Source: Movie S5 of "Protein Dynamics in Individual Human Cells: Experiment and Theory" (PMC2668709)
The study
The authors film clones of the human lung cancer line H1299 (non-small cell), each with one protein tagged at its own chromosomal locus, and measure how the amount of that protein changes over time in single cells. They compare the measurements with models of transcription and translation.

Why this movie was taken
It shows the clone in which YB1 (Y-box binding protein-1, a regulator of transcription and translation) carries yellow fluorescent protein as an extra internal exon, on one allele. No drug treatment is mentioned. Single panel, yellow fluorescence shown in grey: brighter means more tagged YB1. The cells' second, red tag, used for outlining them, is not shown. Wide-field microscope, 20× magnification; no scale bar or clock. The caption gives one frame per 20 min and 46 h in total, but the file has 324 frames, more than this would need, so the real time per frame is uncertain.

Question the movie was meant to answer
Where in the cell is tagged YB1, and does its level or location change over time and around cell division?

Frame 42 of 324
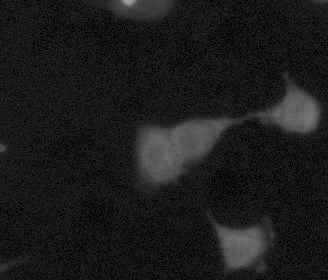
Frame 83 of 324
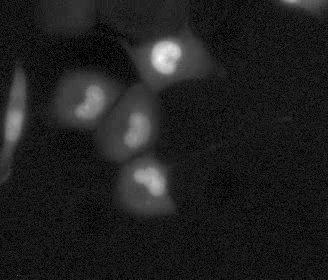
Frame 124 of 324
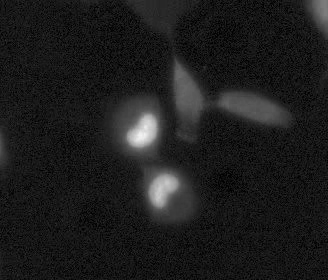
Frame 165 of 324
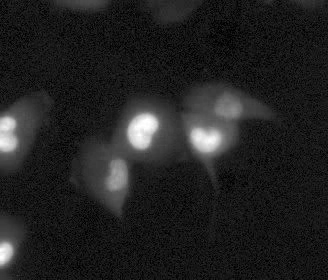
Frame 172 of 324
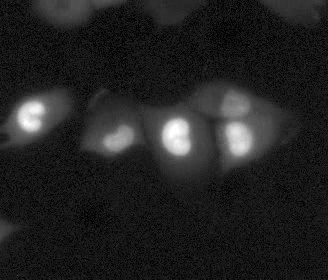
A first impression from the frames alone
Re-formed nuclei stay without YB1 enrichment for about a fifth of the cell cycle. Daughters hold tagged YB1 diffusely for about 28 to 45 frames after division, then enrich it in the nucleus. The notes place re-formed nuclei with nucleoli much earlier in transmitted light. Against followed cycles of 169 to about 195 frames, the delay is very roughly 15 to 27% of a cycle, a fraction that does not depend on the uncertain frame interval. Bulk import normally resumes soon after the envelope closes, so simple re-import does not explain this. It suggests a cytoplasmic hold (mRNA binding, anchoring), a modification, or nuclear binding sites that appear later. This is earlier than the late-G2 entry reported elsewhere and could precede S phase, though no cycle marker is present.

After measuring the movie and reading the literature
Newborn cells refill nuclei with YB1 late
In 8 of 8 daughter cells measured, tagged YB1 stayed spread through the cell well after the nucleus had re-formed, for roughly a sixth to a third of a cell cycle, before building up in the nucleus, a timing the authors' own figures already show.

The decisive tests of cause (nuclear photobleaching, a translation block, an import reporter and a cycle marker in the same cells) cannot be run on this movie. What follows separates what is seen from what is inferred.

Seen: when these H1299 cells divide, tagged YB1 spreads through both daughters and stays spread after they flatten. Nuclei were placed from the matching transmitted-light movie, where nucleoli are visible about 15 frames after division in the first family. In 8 of 8 daughters from 5 divisions, YB1 was not clearly enriched there at first; 7 of 8 later passed a sustained 1.5-fold ratio, at ages of about 33-49 frames, and 6 of 8 passed twofold. Including two more daughters judged by eye, visible onset spans about 27-52 frames, or 15-31% of cycles of roughly 167-197 frames. The first reader's observation holds; its range was narrow. Two cells (U, Q) read 1.3-1.4 early on, and a nucleus darker than the cytoplasm is visible in U and V but not established by the ratios.

In the anillin clone, 2 of 2 daughters of one division were about twofold nuclear within five frames. This argues against a general import delay, but it is one division in another clone.

The proposed hold-and-release is only partly supported. Release alone predicts a dimming cytoplasm. Around the nucleus, signal was flat in 7 of 8 cells; in one (U) it fell 26%. Whole-cell signal rose in 3 of 3 cells measured, by about a quarter together. These favour newly made protein as the main source of the nuclear pool. Against this, the non-nuclear total fell in cell L, though by an unreliable split, and the early post-division loss was only 17%, far less than the paper plots. Why older protein stays out (mRNA binding, phosphorylation, or breakdown inside the nucleus) is untested.

The source paper already shows the timing. Figure 1A has YB1 diffuse at 10% of the cycle and starting to be nuclear at 20%; Figure S2 plots the nuclear minimum near 15-22% followed by a rise over a flat cytoplasm. The text speaks of degradation and then nuclear accumulation, without remarking on the gap after nuclear re-formation. Other figures were not opened; their captions concern levels rather than location.

Elsewhere YB-1 is cytoplasmic in G1 with late-G2 entry, or cited as entering at G1/S; cohesin-STAG2 gives precedent for slow post-mitotic import.

Verdict: real in every daughter measured in this one field, already in the source, with modest interest in why inherited YB1 does not concentrate in early nuclei.

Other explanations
1) Release of a held cytoplasmic pool (the first reader's main idea), ~25%: for, protein is present while the nucleus is not enriched, and cell U (1 of 8) dims in the cytoplasm; against, 7 of 8 do not and total rises in 3 of 3. Needs nuclear photobleaching; not runnable.
2) Nuclear breakdown of imported YB1 in early G1, ~12%: gives the same empty nucleus; needs a proteasome block; not runnable.
3) General late import, ~5%: against, 2 of 2 ANLN daughters, but these are from one division of another clone with its own uncertain frame interval.
4) Optical effect of rounded or out-of-focus daughters, ~3%: against, flat daughters with nucleoli in focus remain diffuse for 10-30 further frames.

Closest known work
PMC2668709 (opened, source): same clone; pictures and plots the nuclear minimum and later rise; explains level by degradation then synthesis. This is the nearest. Left as new: only the remark that nuclei have re-formed while inherited YB1 is not enriched, with an ANLN comparison of one division.
PMC7072210 (opened, keyword passages): YB-1-EBFP2 in FUCCI A549 cells, cytoplasmic in G1, nuclear in late G2/M, dephosphorylation of S102/165/176 required. Same: cytoplasmic in G1. Differs: entry much later, transfected tag.
PMC5351623 (opened, keyword passages): cites YB-1 entry at G1/S; circadian control of nuclear YB-1 in zebrafish. Differs: no post-mitotic single-cell timing in passages read.
PMC11160728 (opened, keyword passages): cohesin-STAG2 import takes ~2 h after mitosis, STAG1/CTCF ~10 min; precedent for protein-specific delay.
PMC3492413 (opened, keyword passages): same lab, 495 clones; no YB1 passage returned.
PMC8745666, PMC7016903 (not opened, search abstracts): phosphorylation and transcription inhibition affect YB-1 nuclear localisation.

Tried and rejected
Brightest-spot over annulus was contaminated by neighbouring bright nuclei (P f134-138). A brightness threshold for nuclear and remaining totals misclassified thick centres before the switch, so it is not used for the conclusion, though its fall in L is reported. Totals across mitosis are not trusted because of clipping. Numerical proof of nuclear exclusion failed: it rests on viewing. Repeated-frame tests did not settle the frame interval.

